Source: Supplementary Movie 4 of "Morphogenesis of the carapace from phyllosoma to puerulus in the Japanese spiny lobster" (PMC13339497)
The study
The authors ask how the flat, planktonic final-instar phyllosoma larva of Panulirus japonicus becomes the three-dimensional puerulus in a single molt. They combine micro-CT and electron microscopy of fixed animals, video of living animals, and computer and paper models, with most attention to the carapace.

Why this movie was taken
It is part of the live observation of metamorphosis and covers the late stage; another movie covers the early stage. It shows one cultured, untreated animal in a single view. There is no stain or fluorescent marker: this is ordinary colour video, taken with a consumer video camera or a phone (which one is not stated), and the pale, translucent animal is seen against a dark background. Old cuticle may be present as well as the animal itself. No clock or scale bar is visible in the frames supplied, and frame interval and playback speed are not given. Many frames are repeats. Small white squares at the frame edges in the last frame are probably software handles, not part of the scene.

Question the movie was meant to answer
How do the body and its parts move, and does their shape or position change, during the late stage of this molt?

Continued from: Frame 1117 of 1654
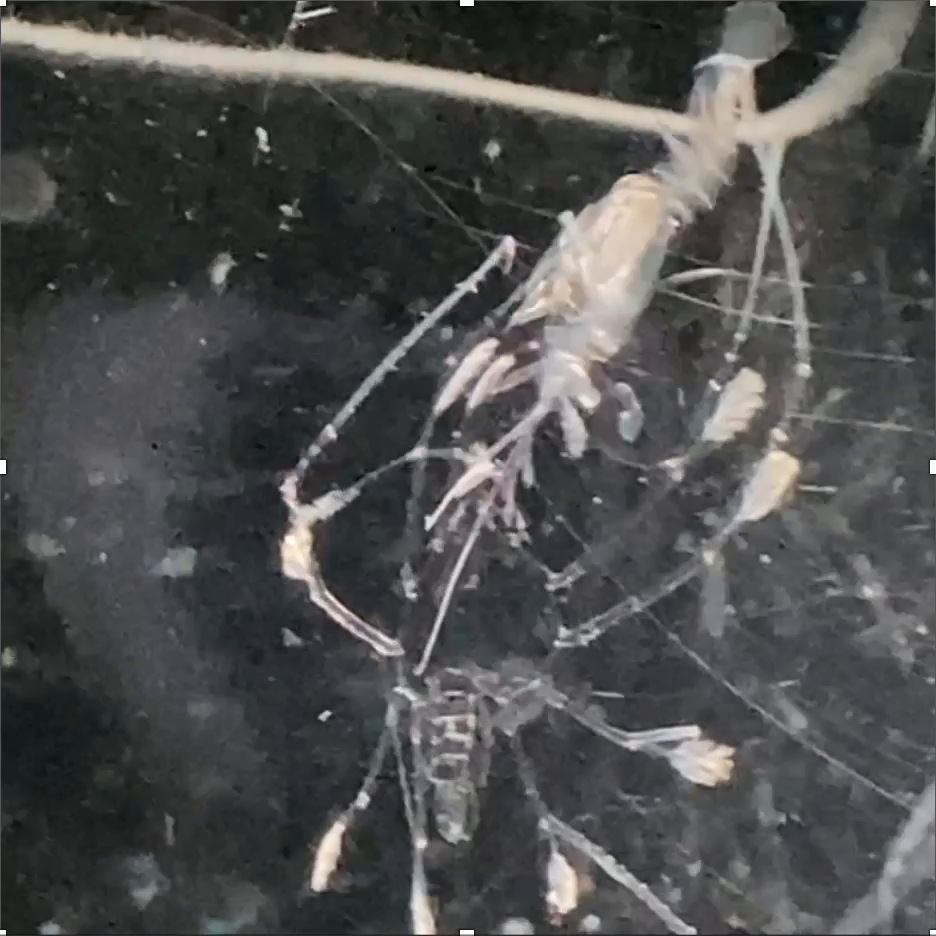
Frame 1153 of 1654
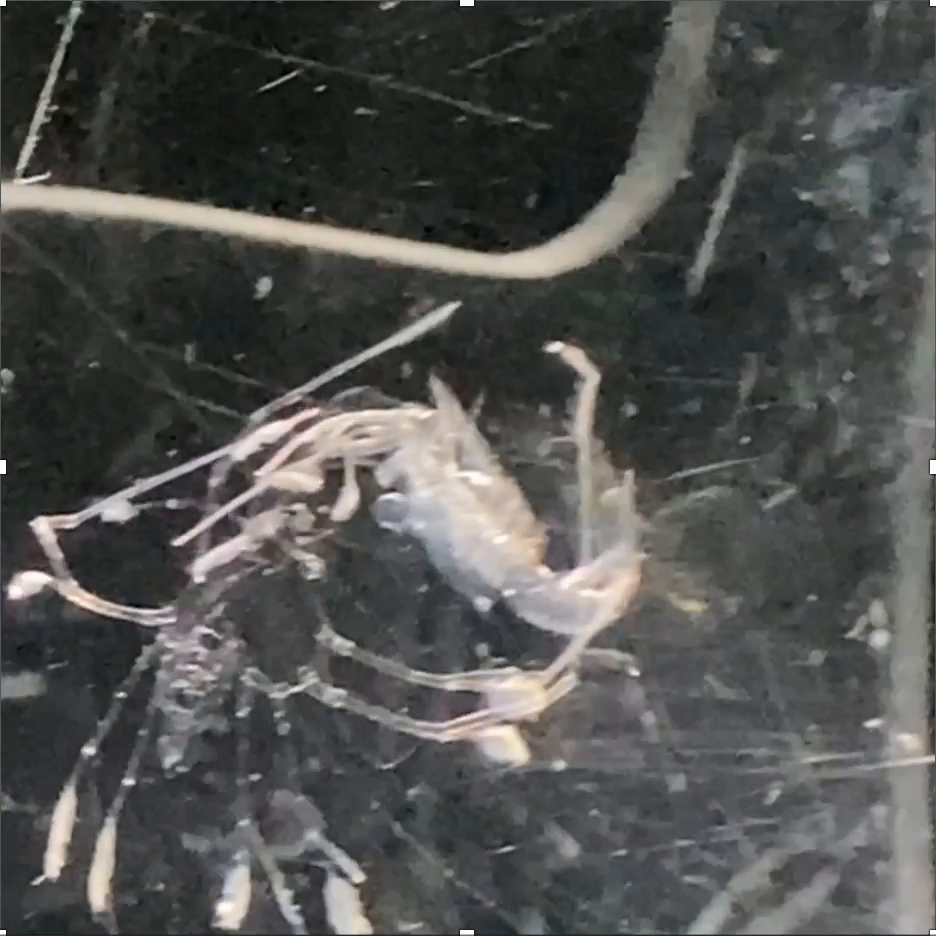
The puerulus makes another vigorous abdominal stroke, but its head stays tethered to the cast, so the stroke turns it more than it carries it away. The straight abdomen first curls tightly under the body. It then blurs as the whole trunk swings about a quarter turn around the head, ending on the other side of the feathery cast limbs. The tail curls again, partly reopens and then holds a bent shape. Fast flexor contraction followed by weaker extension is the likely cause, with tension at the head acting as a pivot.

A bundle of slender strands still runs from the head into the old limbs. Some may be antennae or front legs not fully withdrawn, others cast branches. Two old limbs now lie across the bent tail, and the cast is drawn closer to the head, so snagging persists.

Paired clear ovals stay with the head throughout, favouring eyes, or attached old eye cuticle, over bubbles. The carapace turns as a smooth, elongated shield without detectable reshaping.

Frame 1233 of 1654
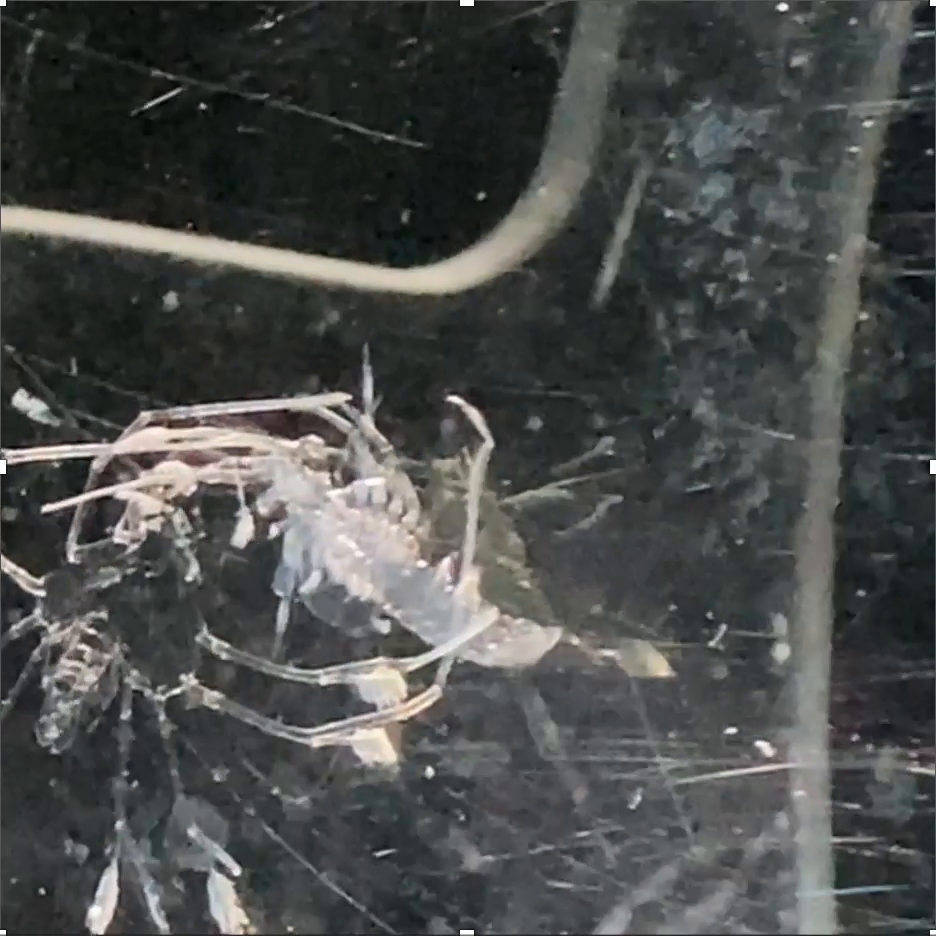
The puerulus now holds its place and works its appendages instead of swimming, slowly spreading walking legs and then straightening its abdomen. Legs beside the head lift outward and bend at their joints, and later one on the opposite flank reaches out next to the clear oval. Thoracic muscles are probably drawing limbs free or bracing them against the cast. The tail stays bent for about half the interval, then extends past the old limbs still crossing it, so they do not prevent extensor muscles from opening it.

The trunk also rolls, exposing rows of leg bases on its underside. A thin, clear, curved lobe comes into view along the flank. It may be the carapace's free side margin, but a folded leg or old cuticle is also possible, and the roll alone could reveal it.

The head bundle still enters the cast, and the gap between head and cast does not clearly widen, so this effort brings no obvious release. Carapace reshaping remains unproven.

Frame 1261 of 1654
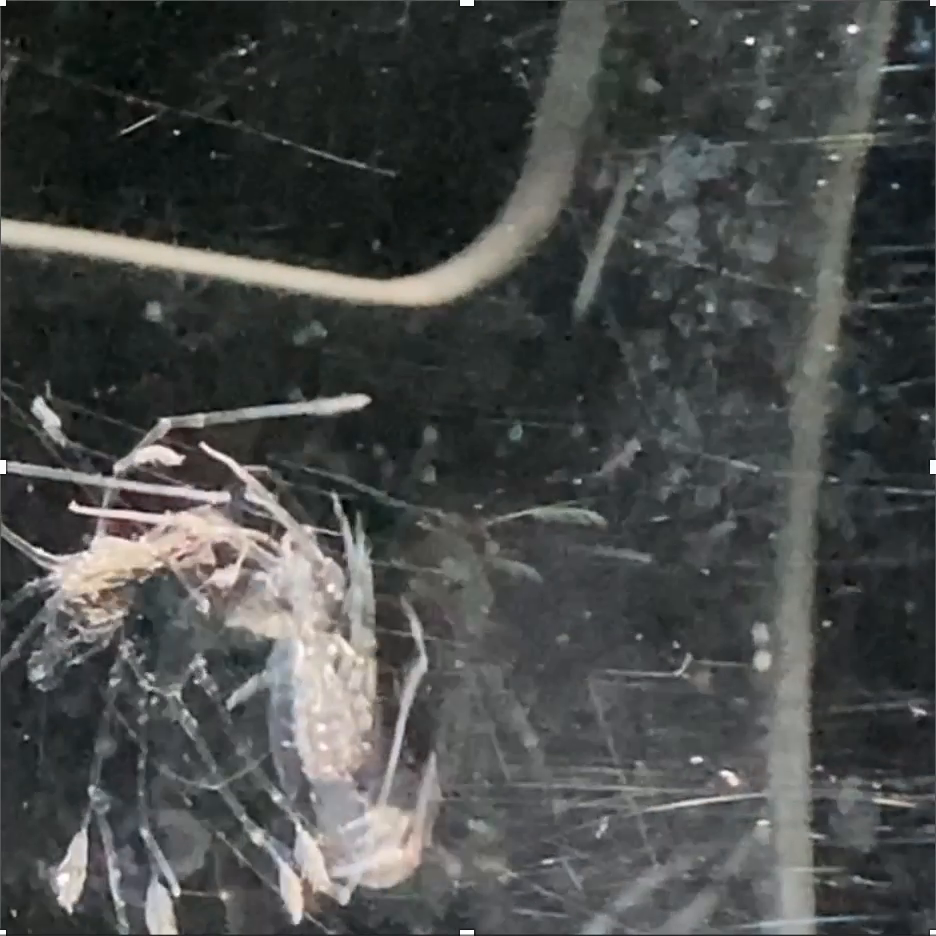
The puerulus makes another abdominal stroke, and with its head still held by the cast, the stroke mostly swings the body. After a still start, the tail sweeps toward the old limbs with its fan open. The whole trunk then quickly turns through roughly an eighth of a circle about the head and stops with the tail tip bent. Abdominal flexors probably power this, while the tethered head acts as a pivot.

The two old limbs that lay across the tail are pushed out straighter, their joints yielding like passive hinges in empty cuticle. The trunk then slides a short way tailward while the strands at the head bunch into a tighter tangle. This could be a small gain in withdrawal, but the strands still join head and cast, so release is not shown.

During the swing, the clear flank lobe moved with the trunk and briefly looked broader over the appendages. That favours a body part, probably the carapace's side margin, over loose old cuticle, but rolling explains its changing width without reshaping.

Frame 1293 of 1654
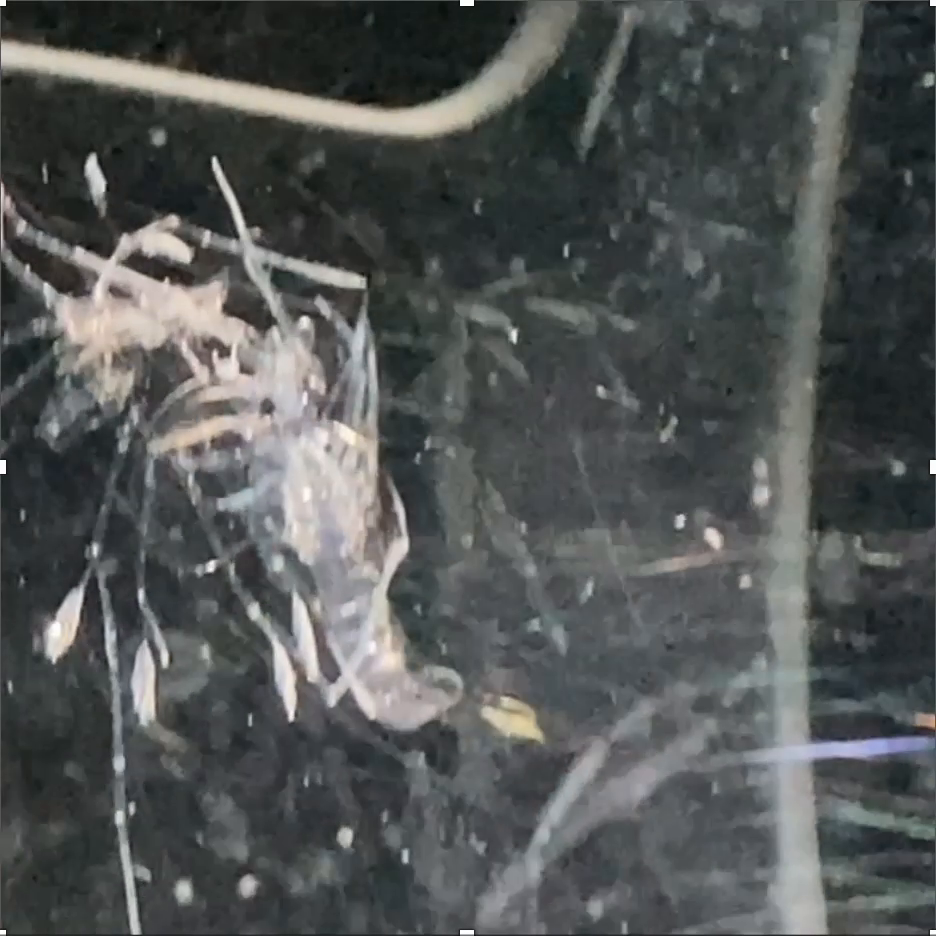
The puerulus has switched from tail strokes back to leg work, opening its legs on the side nearest the cast while its abdomen slowly extends. A straight limb beside the head swings out headward. Two or more long, bowed, banded appendages then separate from the thorax and arc toward the old limbs. Thoracic muscles are probably drawing out or spreading living walking legs, whose bowing fits soft cuticle or tips still caught in the cast. On the opposite flank, the hooked rod that bends at its joint and settles against the body is the far end of a cast limb looped over the abdomen, folding passively as the tail moves.

The tail's compact bend opens into a longer, segmented abdomen ending in a smooth, still-curled fan, probably through gradual extensor action. The pair of cast limbs still crosses it, their feathery exopods lying beside it. Late in the interval, animal and cast shift together slightly against the background, while most of the whole-scene shift is camera movement. The head bundle persists without clear widening of the gap, so release is not evident. The thorax still shows no distinct carapace reshaping.

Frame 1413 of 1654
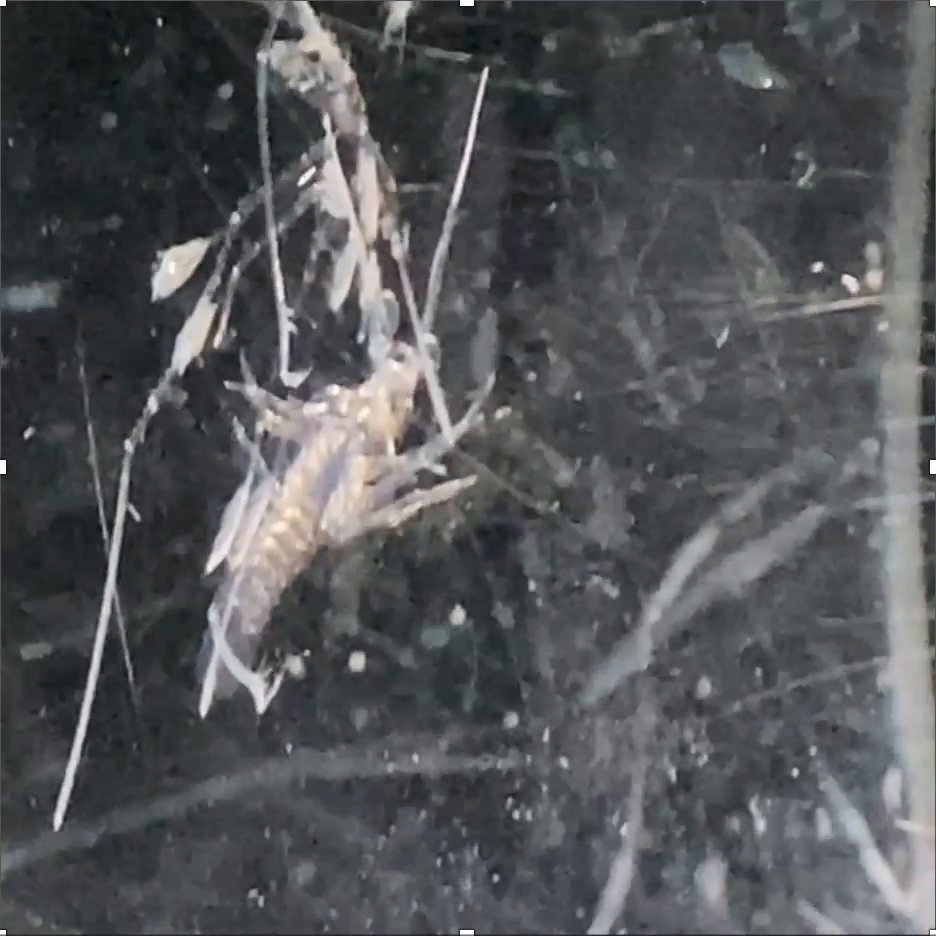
The puerulus makes its strongest backward escape so far, in two strokes, and its eyes very probably pull out of their old cuticle. First it holds place, spreading its legs and broad tail fan. Then the trunk flexes and lunges tailward in a blur, the abdomen partly re-extends, and it flexes again within about twenty frames, probably by abdominal flexors each time. The bulk of the tangled cast does not follow as far; it is drawn out into a narrow train between the old abdomen and the head, as expected when a pull acts through a tether there.

During the second stroke the paired clear ovals, until now beside the head, come to lie ahead of it, empty and with a gap behind them. They are therefore most likely the shed cuticle of the stalked larval eyes. Strands still join head and cast, and these may include antennae not fully withdrawn.

The head is not the only link: two cast limbs remain looped across the abdomen, with their exopods alongside and a spiny tip beyond the tail. The bent limb along the flank belongs to this pair. Walking legs now splay from both flanks. The roll exposes paired segmental ridges, but carapace reshaping remains undetected, and the final shift of the whole scene is largely camera movement.

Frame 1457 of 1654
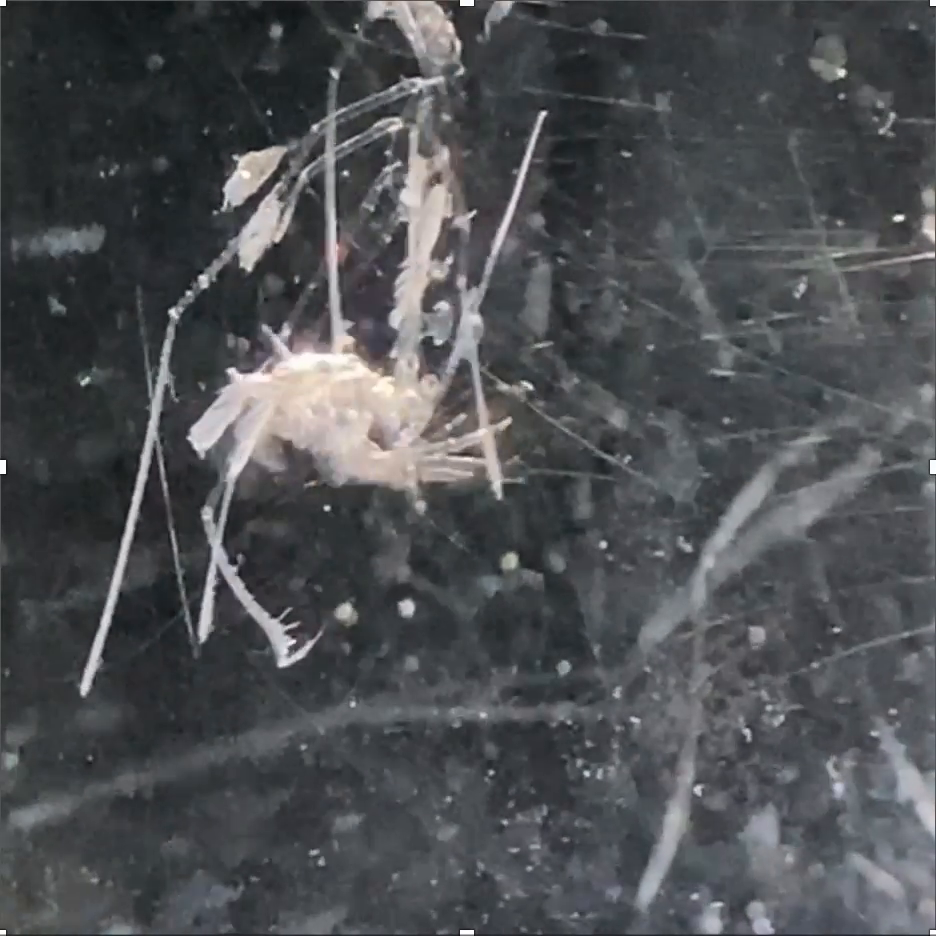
The puerulus makes another sharp flexion, which pulls its head back from the old eye cuticle again but does not break the tether. At first it only braces and spreads its walking legs, those near the head fanning slowly outward, while the head lies close beside the clear ovals already left in the cast. Then, within about eight frames, the extended trunk and abdomen collapse into a compact arch and swing broadside, with several appendages bundled toward the head end. Abdominal flexors probably drive this, although blur hides exactly where the tail lies.

The main cast train barely moves, and the gap between the head and the ovals widens, so head and old head cuticle now move separately. A pale strand still reaches the head region, so complete release is not shown.

The bent, spiny-tipped limb over the tail stays nearly in place as the abdomen leaves it, as expected of passive cast cuticle, while the feathery exopods of the same limbs still lie against the bent abdomen. The arched outline reflects posture, not demonstrated carapace reshaping.

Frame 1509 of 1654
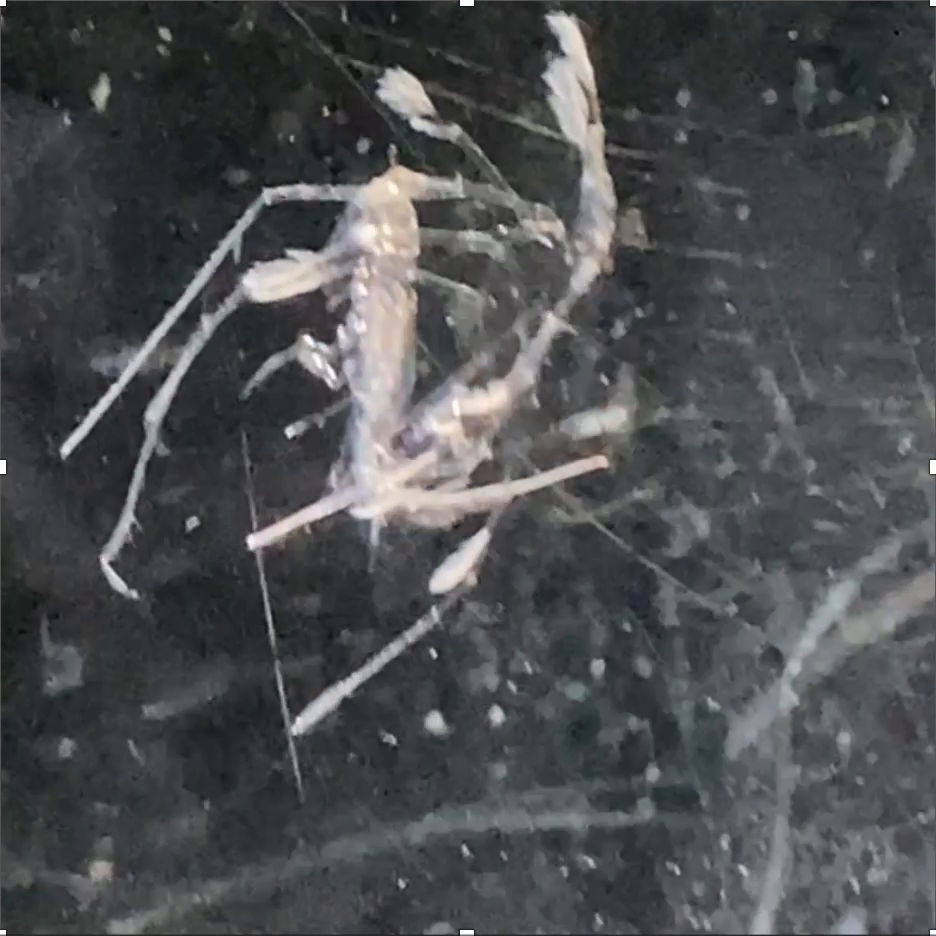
The puerulus unwinds from its flexion and then pivots at the head, which is still in contact with the cast. The compact arch quickly opens into a long trunk, and the abdomen swings from pointing away from the cast to lying alongside its old limbs. Abdominal extensor muscles probably do this. The rounded end is best read as the abdominal bend, with the tail still curled under. The pale lobes beside it are feathery exopods of the cast, since a spiny old limb runs on from them; these limbs still cross the abdomen and are carried along by it.

Movement then slows. A smooth back gives way to banded flank and leg bases, as expected from a roll rather than carapace reshaping. At the head, a folded appendage opens toward the side away from the cast, and a stout rod opposite swings outward from its base. These are probably antennae or front legs coming free, now splayed nearly opposite each other.

The clear ovals at first stay with the cast beside the head, supporting old eye cuticle, and later cannot be picked out. The cast now slants into the head region, so final release is not shown. Much of the late shift is camera movement.

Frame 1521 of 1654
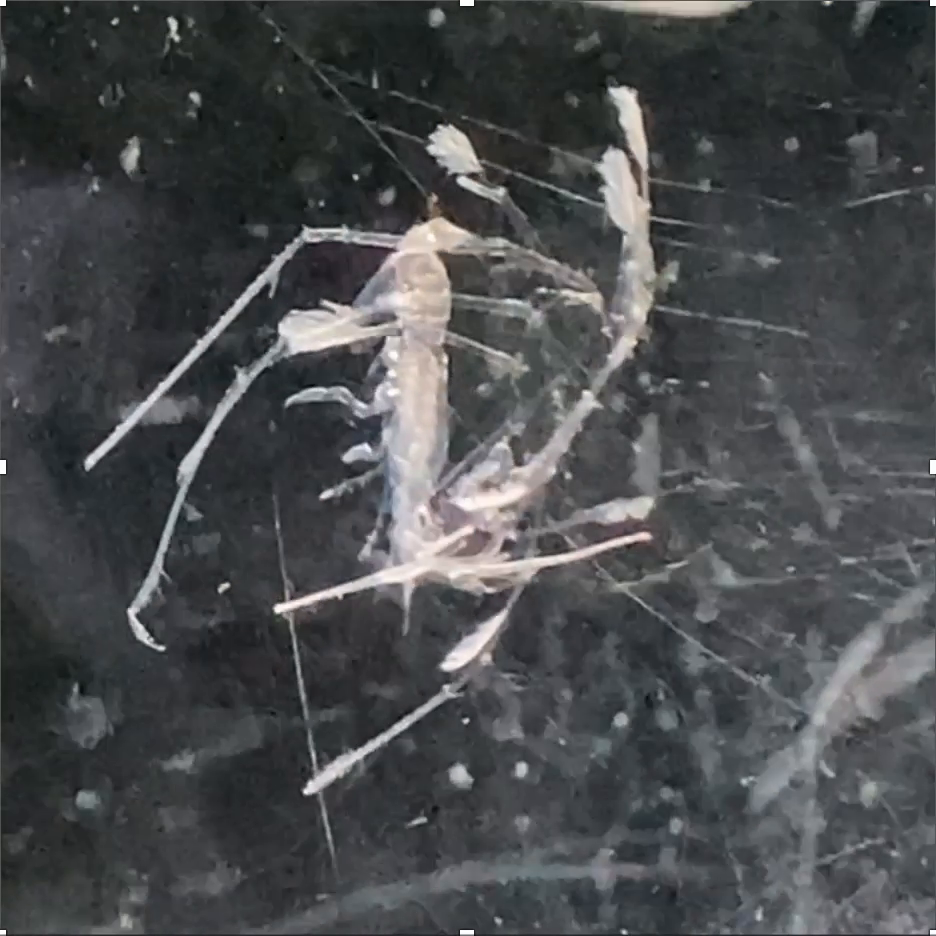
The puerulus now holds its trunk still against the cast and does fine work with its legs, a quiet phase after the last pivot. On the flank away from the cast, short appendages that overlapped beside the leg bases draw apart gradually: the uppermost stretches into a hooked, jointed shape, and a second becomes a separate short lobe below it. Thoracic muscles are probably unfolding small legs through soft cuticle, though a slight roll could add to the separation. One long, jointed limb near the abdominal bend also shifts its far end outward a little; it is spiny and continues from a feathery exopod, so this is a cast limb moving passively.

As the surface glints fade, the leg bases line up along one edge and a smooth thorax meets a segmented, rounded abdomen. A small roll and sharper focus explain this without carapace reshaping. The two stout head rods stay splayed, the cast still slants into the head, and cast limbs still cross the abdomen, so no further release is shown. Most of the overall shift is camera movement.

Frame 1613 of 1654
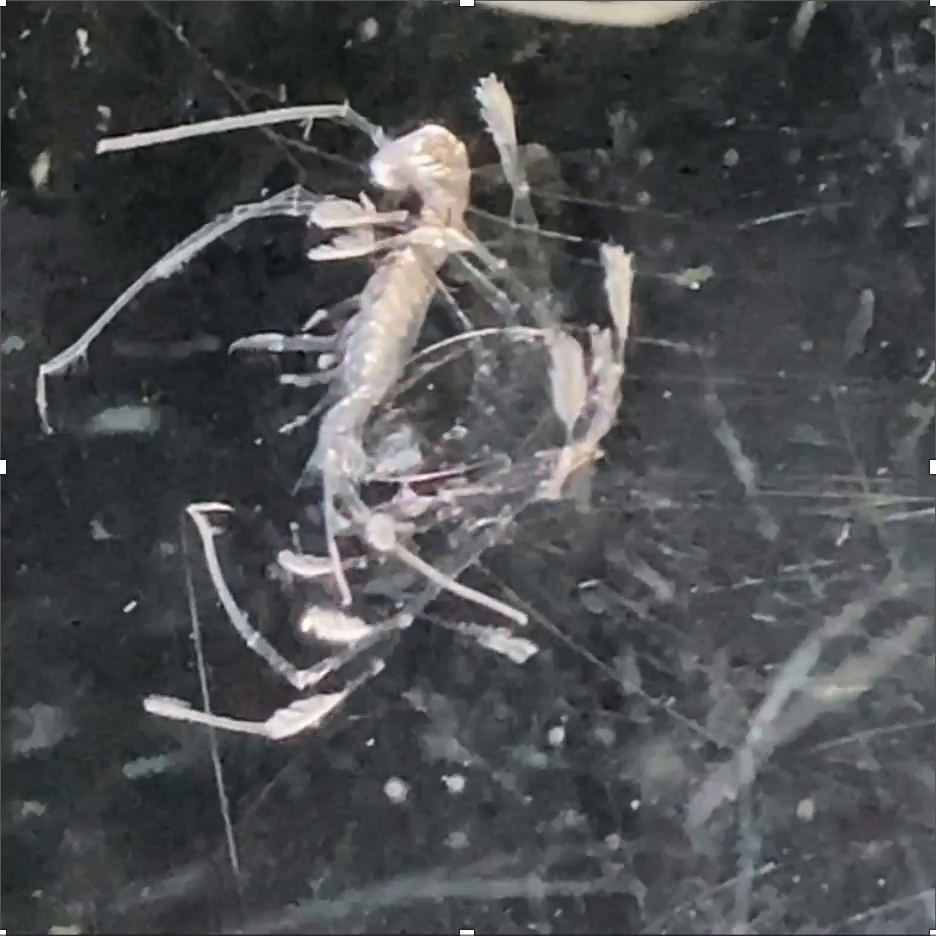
The puerulus makes another abdominal stroke, and its body travels tailward instead of only pivoting. At first the tail curls slowly, broadening the rounded bend, while the hooked walking leg straightens. The abdomen then extends quickly, showing the fan end-on, and curls again as the trunk tilts and moves tailward against the background. Extensor muscles probably cocked the tail and stronger flexors drove the stroke, which ends with the fan tucked under.

During the stroke the two stout head rods swing from nearly opposite to pointing forward, as appendages trail in backward swimming. Their matched swing favours the animal's own antennae over front legs, though roll may exaggerate it. Short legs on the flank sweep headward, then spread again.

Old limbs crossing the abdomen move along with it, while others fall toward the head and refold, so the cast is being dragged and rearranged. Strands still surround the head, leaving release unproven. The newly visible ridged trunk fits roll, not carapace reshaping.

